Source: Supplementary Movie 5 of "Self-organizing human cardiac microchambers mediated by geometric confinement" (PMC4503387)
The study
The authors confine human pluripotent stem cells to small adhesive islands on a plate otherwise coated with non-fouling PEG, put them through a cardiac differentiation protocol (the GSK3 inhibitor CHIR99021 to activate WNT signalling, then the WNT inhibitor IWP-4), and ask how confinement and chemical signals together affect the tissue that forms.

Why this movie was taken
It is an example of the motion analysis of a differentiated colony, here from H9 human embryonic stem cells; no drug treatment is mentioned. It is a label-free greyscale microscope view of one round colony in a single panel. The methods describe such recordings on day 20 at 20 frames per second for 500 frames, analysed with in-house MATLAB motion-tracking software; this file has 448 frames and its playback speed is not stated. The small red marks are an overlay, presumably the software's motion vectors, but no legend is given. No clock or scale bar is visible, and the island diameter is not stated.

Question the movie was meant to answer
Does any part of the colony move, and if so where, how strongly and with what timing?

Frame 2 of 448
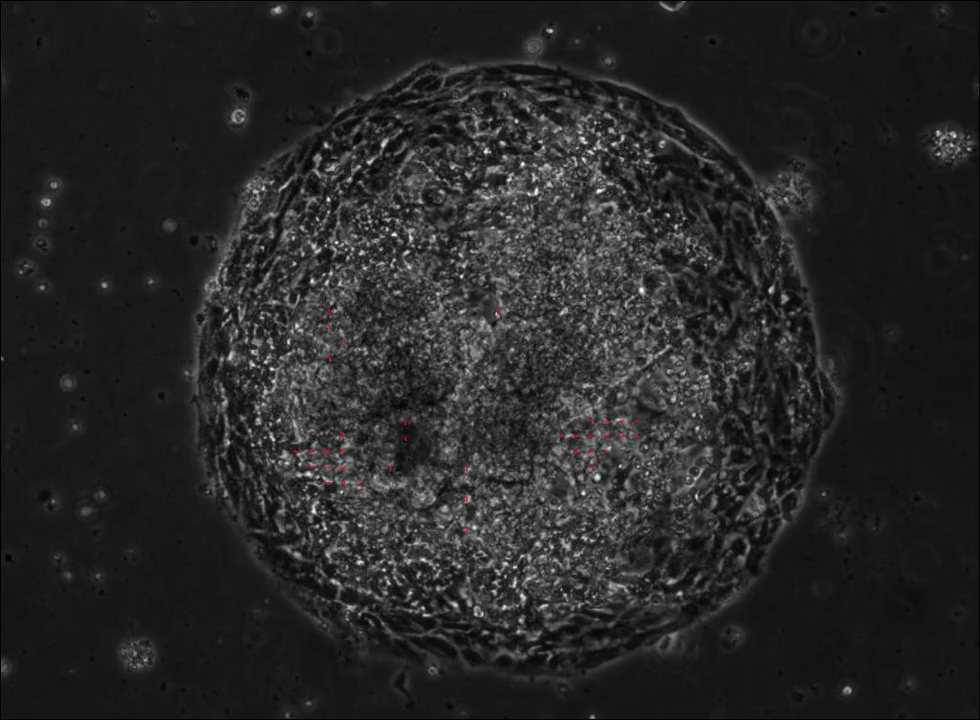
The hESC-derived cells have filled their adhesive island and sorted into two kinds of tissue: a dense, multilayered interior, and a rim of elongated cells aligned along the edge, where the adhesive ends at the non-fouling PEG. Elongated perimeter cells like these are typical of spread, tension-bearing, fibroblast- or smooth-muscle-like cells. In other work on confined colonies, tension is highest at the edge and cell packing is densest at the centre, so position can bias fate; here, without markers, the identity of either zone is inferred from shape alone.

The protocol first activates WNT to drive mesoderm, then blocks it to favour cardiac fate. If cardiomyocytes formed, spontaneous action potentials would let calcium in, trigger its release from the sarcoplasmic reticulum and shorten the sarcomeres, with gap junctions synchronising neighbours. The recording tests this: contraction should appear as brief, repeated displacement that relaxes back, unlike slow crawling or drift.

Part of the interior may already be moving. Short motion marks lie in two main interior clusters on opposite sides of the centre, plus a few scattered sites; the rim carries none. One frame cannot separate shortening, recoil and tracking noise, so beating remains to be shown.

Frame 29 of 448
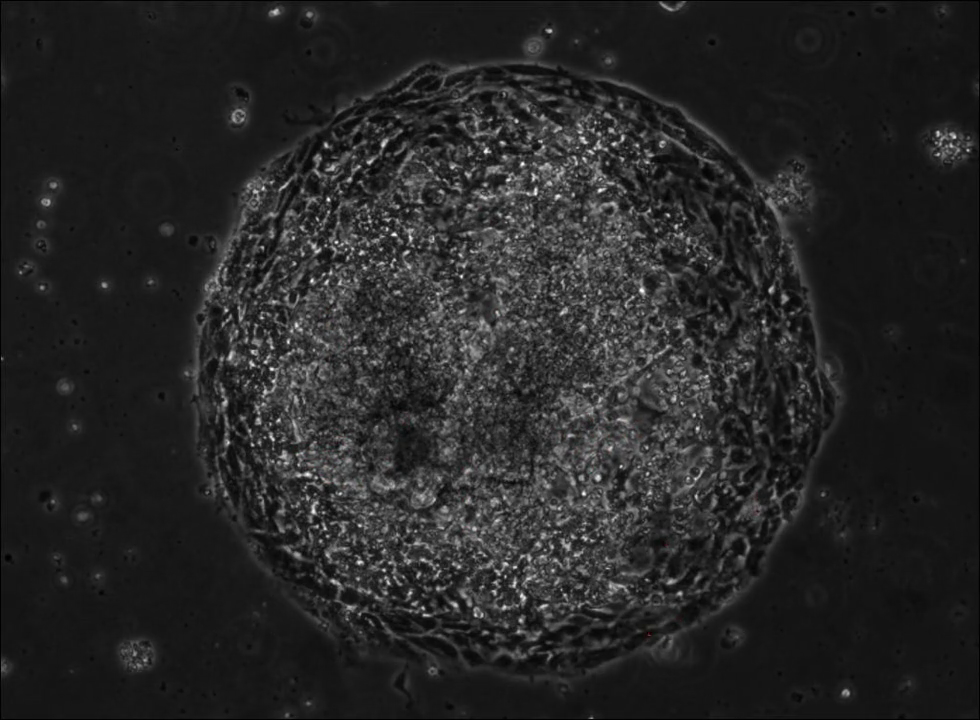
The colony relaxes from a beat that was already under way when recording began. The flanks and dense interior ease back over roughly the first ten frames, fast at first and then with a slow tail, and their motion marks are gone by frame 4. The opening clusters were therefore recoil rather than noise, as expected when calcium is pumped away and cross-bridges release.

A separate patch high in the interior, near the rim, relaxes later. It stays contracted to about frame 6, then its two sides move apart until about frame 12, with almost no marks because the movement is small and slow. Its delay relative to the main region suggests that it was activated later or by its own pacemaker.

From then to frame 29 the tissue keeps its arrangement. One image in three repeats the one before it, so at 20 exposures per second this stillness lasts a little over half a second, unremarkable for spontaneously beating stem-cell-derived cardiomyocytes, in which pacemaker-like cells drift slowly back toward threshold. A few isolated marks flicker along the rim, too sparse to show contraction.

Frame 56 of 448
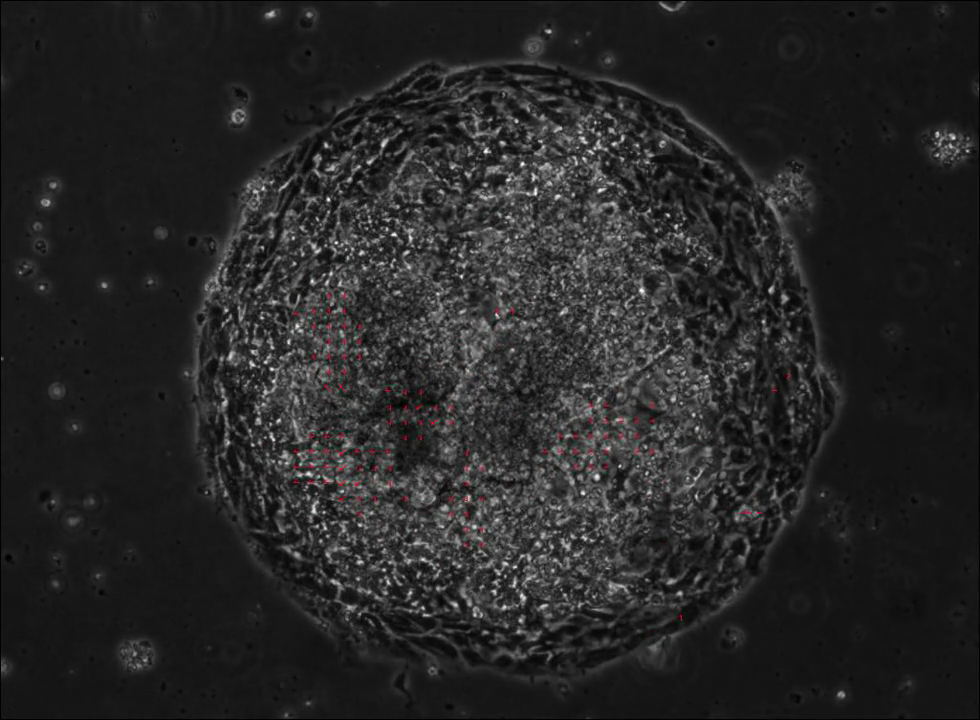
Part of the interior now contracts, most likely as one beat of coupled cardiomyocytes. After lying still through frame 45, a broad, off-centre region of dense tissue is pulled inward at frames 46 to 47: the two flanks move toward each other while tissue above and below closes on the dense centre. This convergence is what active shortening should produce. Few marks remain at 51, yet the tissue stays fully displaced, so it is held shortened and the marks report movement from one image to the next, not distance from rest. At 56 it recoils, more slowly and in patches, as calcium is presumably pumped back into the sarcoplasmic reticulum and out of the cells.

Such near-simultaneous motion suggests electrical coupling, though passive neighbours may also be pulled. The high interior patch that relaxed late at the opening takes no part in this beat, so excitation does not reach or trigger it every time. The rim shows only isolated marks. The patchy recoil at 56 resembles the opening clusters, supporting those as the end of an earlier beat.

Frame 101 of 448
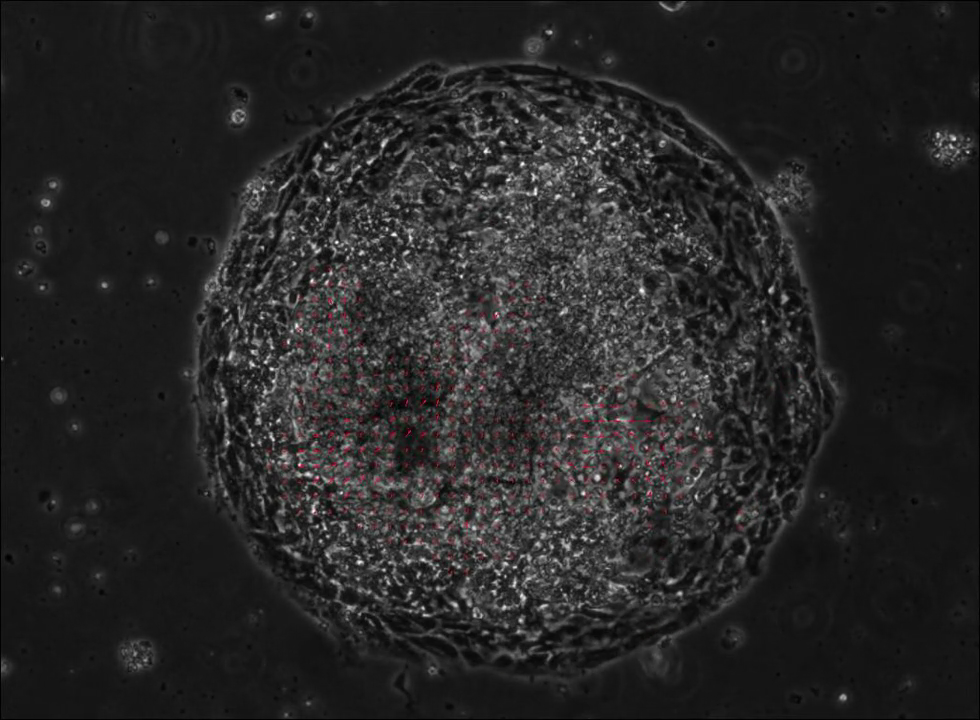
The colony beats again: after lying still from about frame 63 to 99, the coupled interior tissue shortens at frames 100 to 102 over much the same broad, off-centre region as in the first beat. Recurrence in the same place, with no lasting rearrangement in between, argues against crawling, drift or noise and strongly favours spontaneously active cardiomyocytes.

The two onsets lie about 55 frames apart, and the opening recoil precedes the recoil at frame 56 by the same gap. Allowing for the repeated images, that is about 1.8 seconds at 20 exposures per second, or near 33 beats per minute, probably paced by slow depolarisation in some of these cells.

Marks point differently in the two flanks and in the dense tissue between them because all of it is pulled toward a common centre; sarcomere alignment cannot be read from that. The high interior patch near the rim again stays still, as does the rim apart from a few isolated marks.

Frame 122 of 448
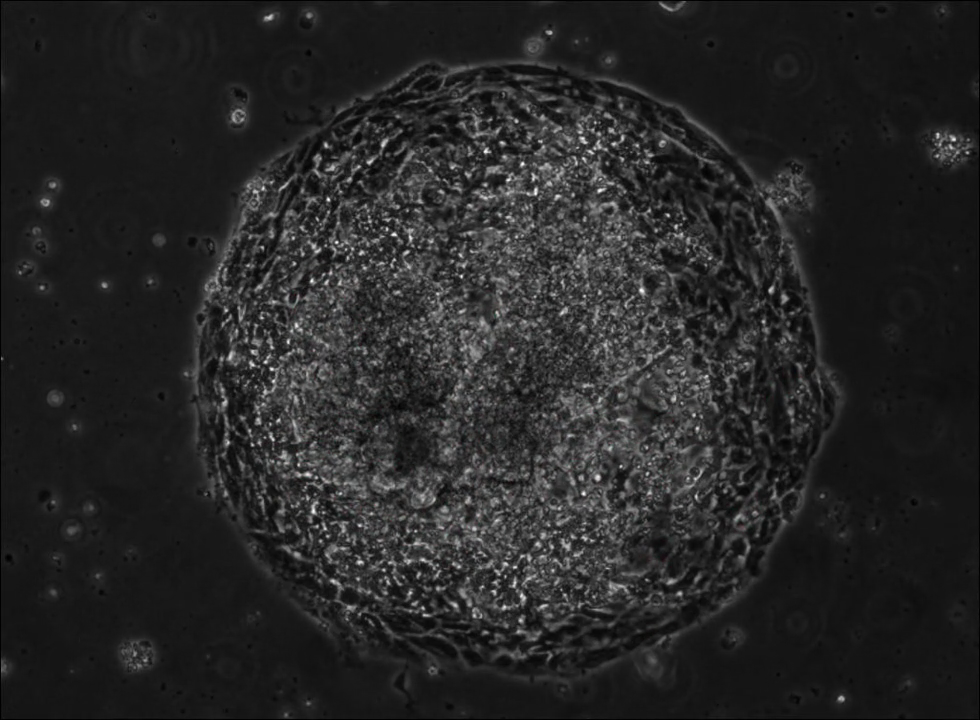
The main beating tissue completes its second cycle, and a second patch of interior tissue contracts on its own timing. In the main region the tissue is held shortened at frames 105 and 108, when it is almost still but fully displaced, then recoils from about 109 to 115 in separate patches, with calcium presumably being cleared and cross-bridges releasing. A faint crease between the two dense patches looks sharper while it is held shortened.

As the main region begins to recoil, the high interior patch near the rim shortens at frames 109 to 112: its two sides move toward each other by roughly 1.6% of their spacing, hold, and part again between about 117 and 122. Opposite sides converging on a point within the patch means that its own cells contract; simple pulling by the main region would drag it one way. It starts about 8 frames after the main onset, or 0.3 seconds at 20 exposures per second, and did not fire with the previous beat. Either excitation crosses to it slowly and not every time, or it has its own pacemaker.

Recoil at frames 2, 56 and 111 is about 55 frames apart, a steady rhythm near 33 beats per minute. The rim shows only isolated marks.

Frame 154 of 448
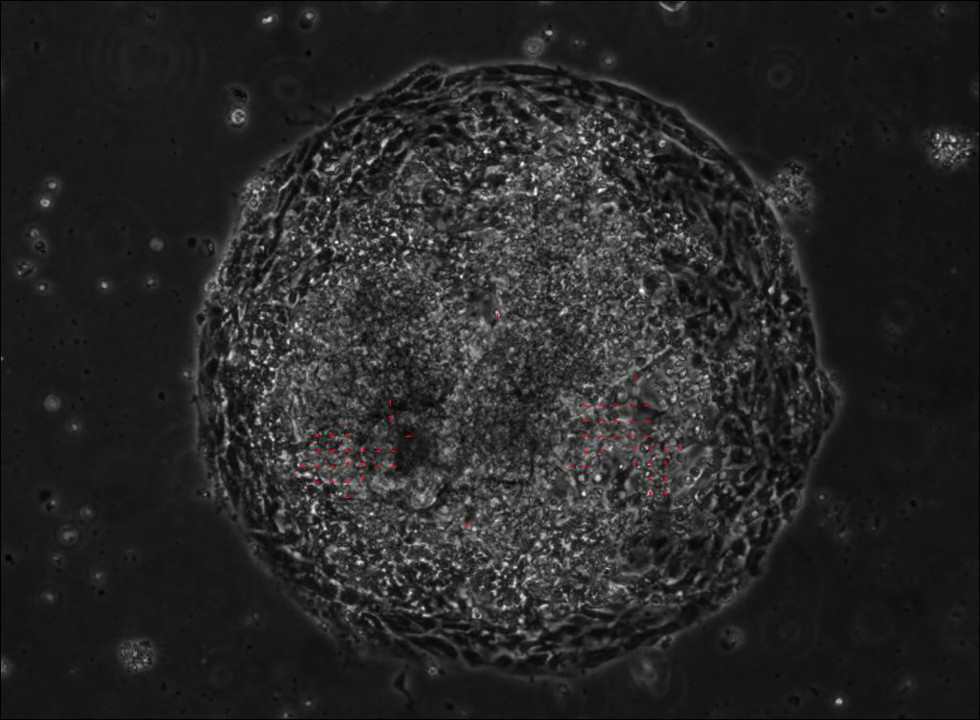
The cardiomyocyte-like tissue starts a third beat on schedule: after staying still from about frame 124 through 153, part of the interior moves at frame 154. The timing fits contraction rather than relaxation, which would be expected about ten frames later. Since the first onset, two cycles have taken about 109 frames, or 54 to 55 each. That is near 33 beats per minute at 20 exposures per second, allowing for repeated images, and this regularity suggests one dominant pacemaker site for the main region, probably with gap-junction spread.

Motion is limited at this instant to two patches flanking the dense centre, smaller than the broad region seen in the earlier contractions, so shortening is probably caught at its start. Both flanks move within the same frame, so excitation seems to reach them almost together, ahead of the centre between them. The high interior patch stays at rest here, having fired only late in the previous beat. The rim shows no motion.

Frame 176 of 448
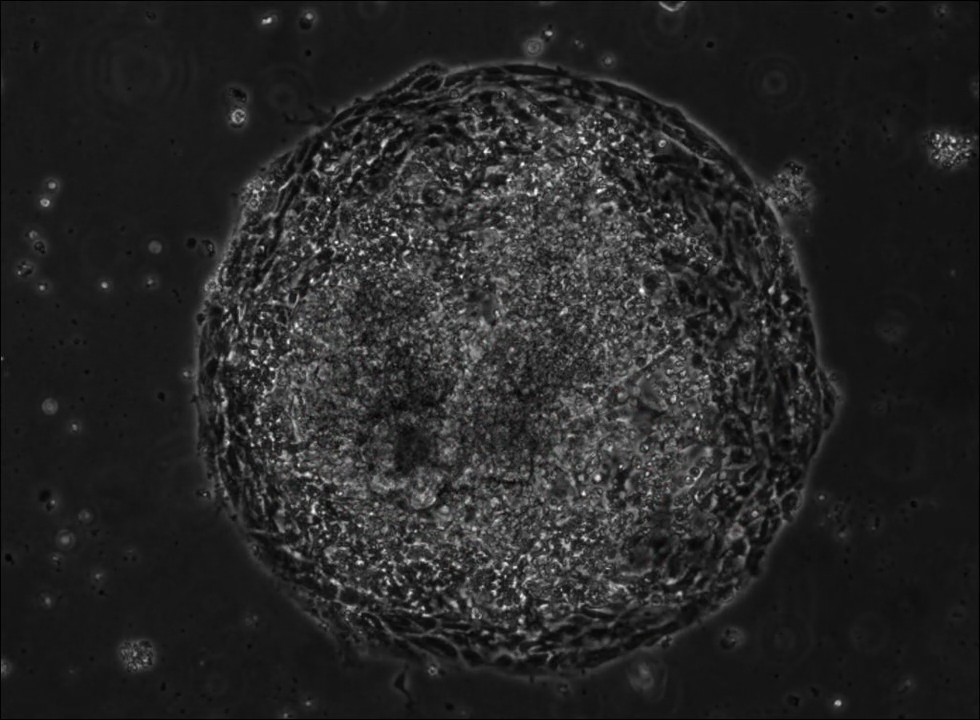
The main region finishes its third beat and relaxes, and then the high interior patch near the rim contracts alone. After shortening at frames 154 to 157, the main tissue is held short to about 162, recoils over several interior patches at 163 to 166, and is nearly back at rest by 172, when calcium has presumably been mostly cleared. At 161 a small group of marks appears in the flank opposite the darkest dense patch; that tissue is still being drawn slightly further inward, so this is a shift during the hold rather than early relaxation. Recoil at 2, 56, 111 and 164 keeps a cycle of about 55 frames, near 33 beats per minute.

From about frame 173 to 176 the upper patch shortens while the main region is almost still, its two sides converging as they did after the second beat. This shows it contracting rather than being pulled. It starts about 19 frames after the main onset, against 8 in the previous beat, so the coupling between the two regions is not fixed: conduction into the patch may be slow and variable, or the patch may pace itself. In cultured cardiomyocyte sheets, geometry and admixed fibroblasts can delay or block conduction regionally (PMC6610482). The rim shows no organised motion.

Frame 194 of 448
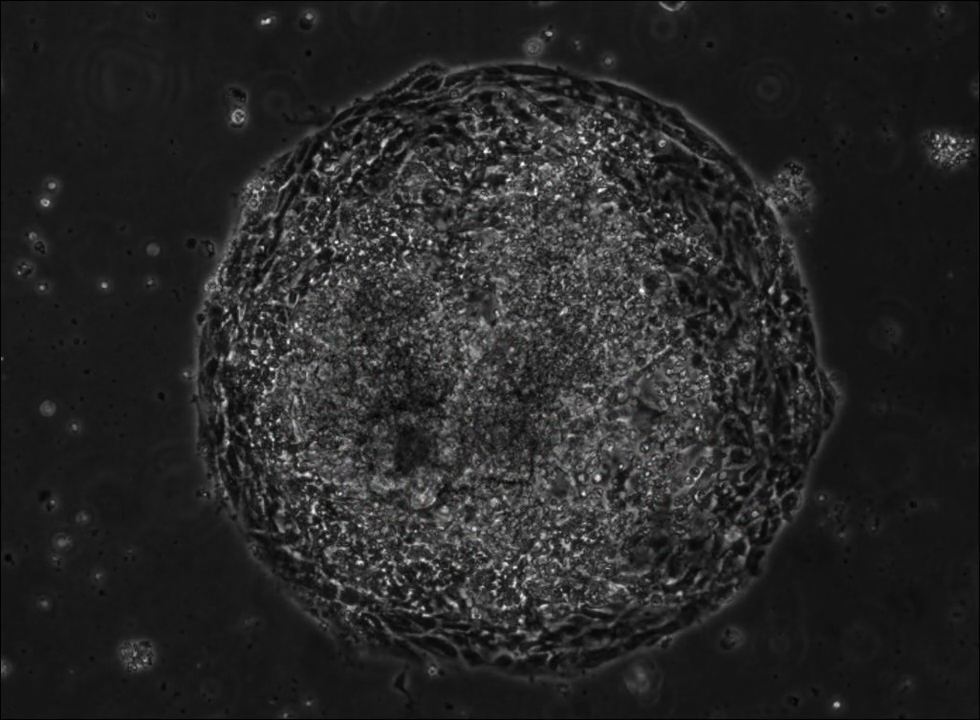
The main cardiomyocyte-like region stays relaxed between its third and fourth beats, while the high interior patch completes a contraction of its own. The patch is held shortened to about frame 180, then its sides ease apart until about 190, reaching half recoil near 185, so its twitch took around 16 frames in all, or about half a second at 20 exposures per second. Nothing comparable happens in the main region, where the dense patches, the crease between them and the neighbouring cells keep their positions.

Two parts of one colony can thus be in opposite mechanical states. If a single wave excited both, it reached the patch so late that the main region had already relaxed; otherwise the patch has its own pacemaker. Motion alone cannot decide.

Mechanical stillness of the main region need not mean electrical silence. In spontaneously active stem-cell-derived cardiomyocytes, pacemaker cells drift slowly toward threshold during this phase; this label-free view cannot show that. At the 55-frame cycle its shortening should resume at about frames 209 to 211. The rim stays still.

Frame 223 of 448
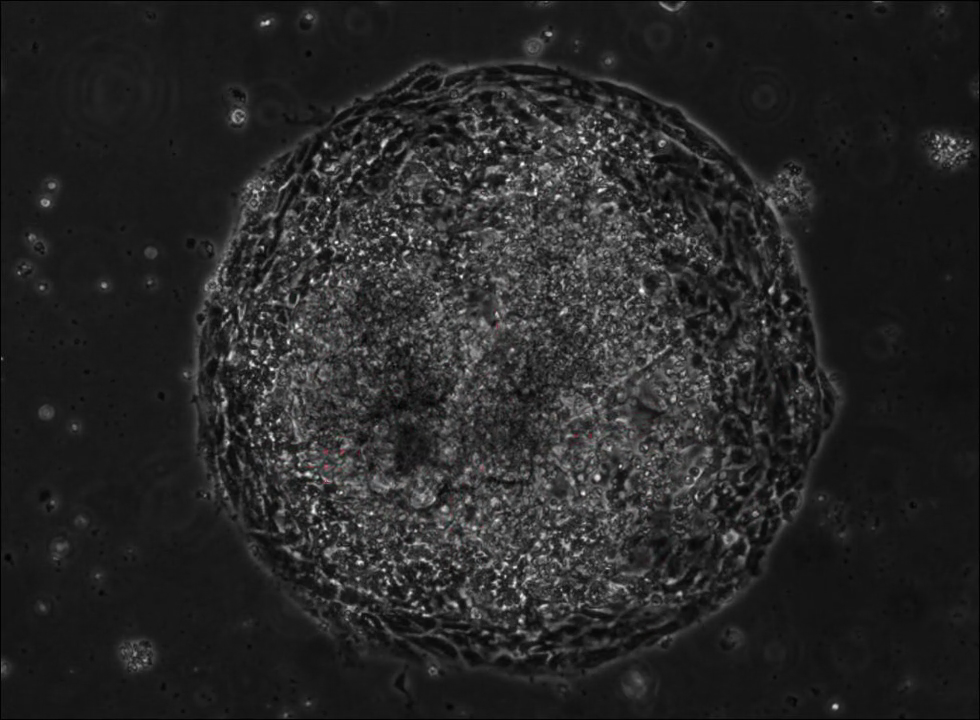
The main cardiomyocyte-like region fires its fourth beat on time. It is still at frame 210, then at 211 to 213 shortens together across both flanks, the dense patch between them and tissue up one side. The interval since the third onset is about 55 to 56 frames, matching the earlier cycles, so the dominant pacemaker keeps its rhythm.

Marks change orientation across the region: diagonal in the dense patch, closer to horizontal or vertical around it. The flanks close on each other and the tissue above and below closes on the centre, as expected when coupled cells shorten together. The tissue travels only about 0.3% of the island's width.

The region is held short from about 214 to 219, when only small groups in the flanks shift, one of them moving slightly further inward. Recoil peaks at 220 to 222 and is down to a few scattered sites by 223. This time the high interior patch that contracted late in the second and third cycles does not fire at all, so it follows the main rhythm only some of the time. The rim shows no organised motion.

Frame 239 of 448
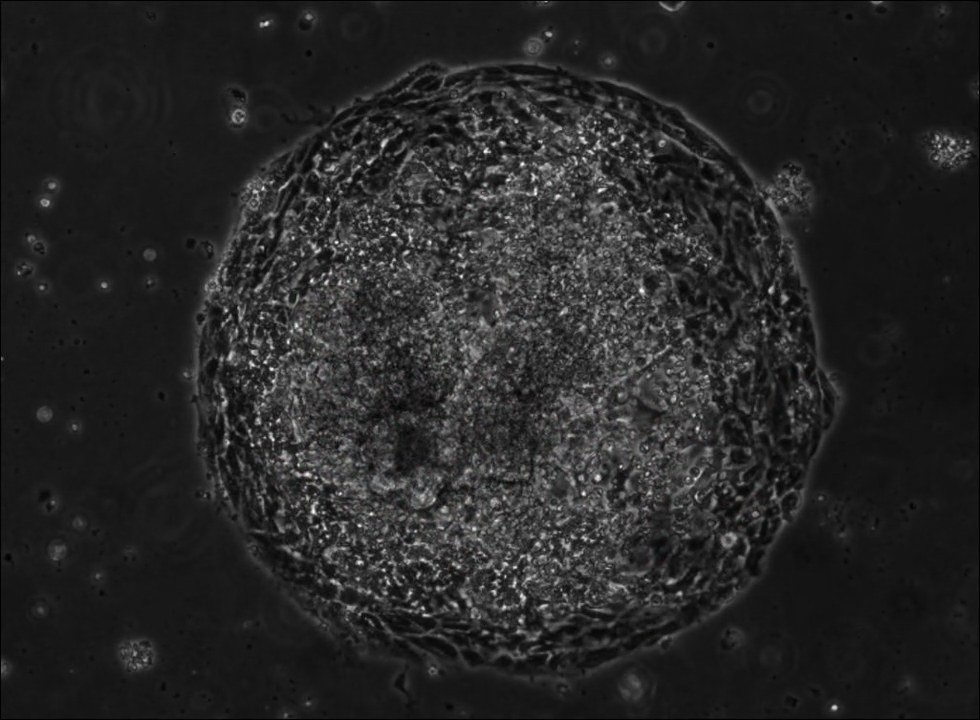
The main cardiomyocyte-like region completes its fourth relaxation and goes back to rest. The scattered motion at frame 223 has almost vanished by 226, and no organised movement follows in the interior or rim through 239, so those last sites were most likely the tail of recoil. Return is fast at first and then slow: at 226 the tissue still keeps roughly a fifth of its displacement, which it loses gradually over the following frames, as expected of falling cross-bridge tension and elastic recoil.

The high interior patch stays still throughout, so it skips this cycle altogether; if the main wave is what triggers it, conduction into it failed this time.

The dense patches and surrounding cells keep their arrangement after four beats, as expected of elastic, reversible shortening rather than tissue remodelling. Cytosolic calcium is presumably falling to its resting level while pacemaker cells drift toward threshold, though neither is visible here. At the 55-frame rhythm, the next shortening should come at about frames 266 to 267, so stillness at 239 is expected.

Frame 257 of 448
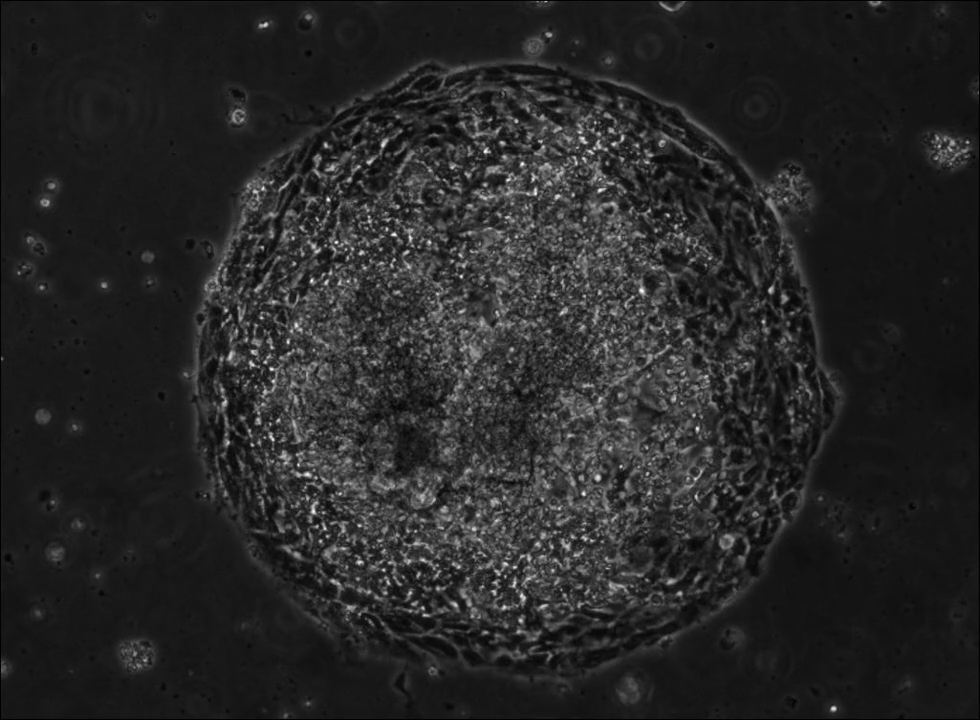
The cardiomyocyte-like tissue stays relaxed between its fourth and fifth beats. Neither the interior nor the rim shows organised motion from frame 239 to 257, and the dense patches, the crease between them and the flanking cells hold their positions. Loose particles in the medium drift slightly over the same frames, so the stillness belongs to the tissue and is not a stalled recording.

With the quiet already seen from 226, this rest spans at least 31 frames, more than half of a 54-to-55-frame cycle and similar to the earlier pauses. Such a long quiet phase suggests that the interval between beats is set mainly by how slowly pacemaker cells depolarise, rather than by how long the tissue takes to shorten and relax, though voltage and calcium are not visible here. No extra beat is seen, and the fifth shortening is still expected at about frames 262 to 270.

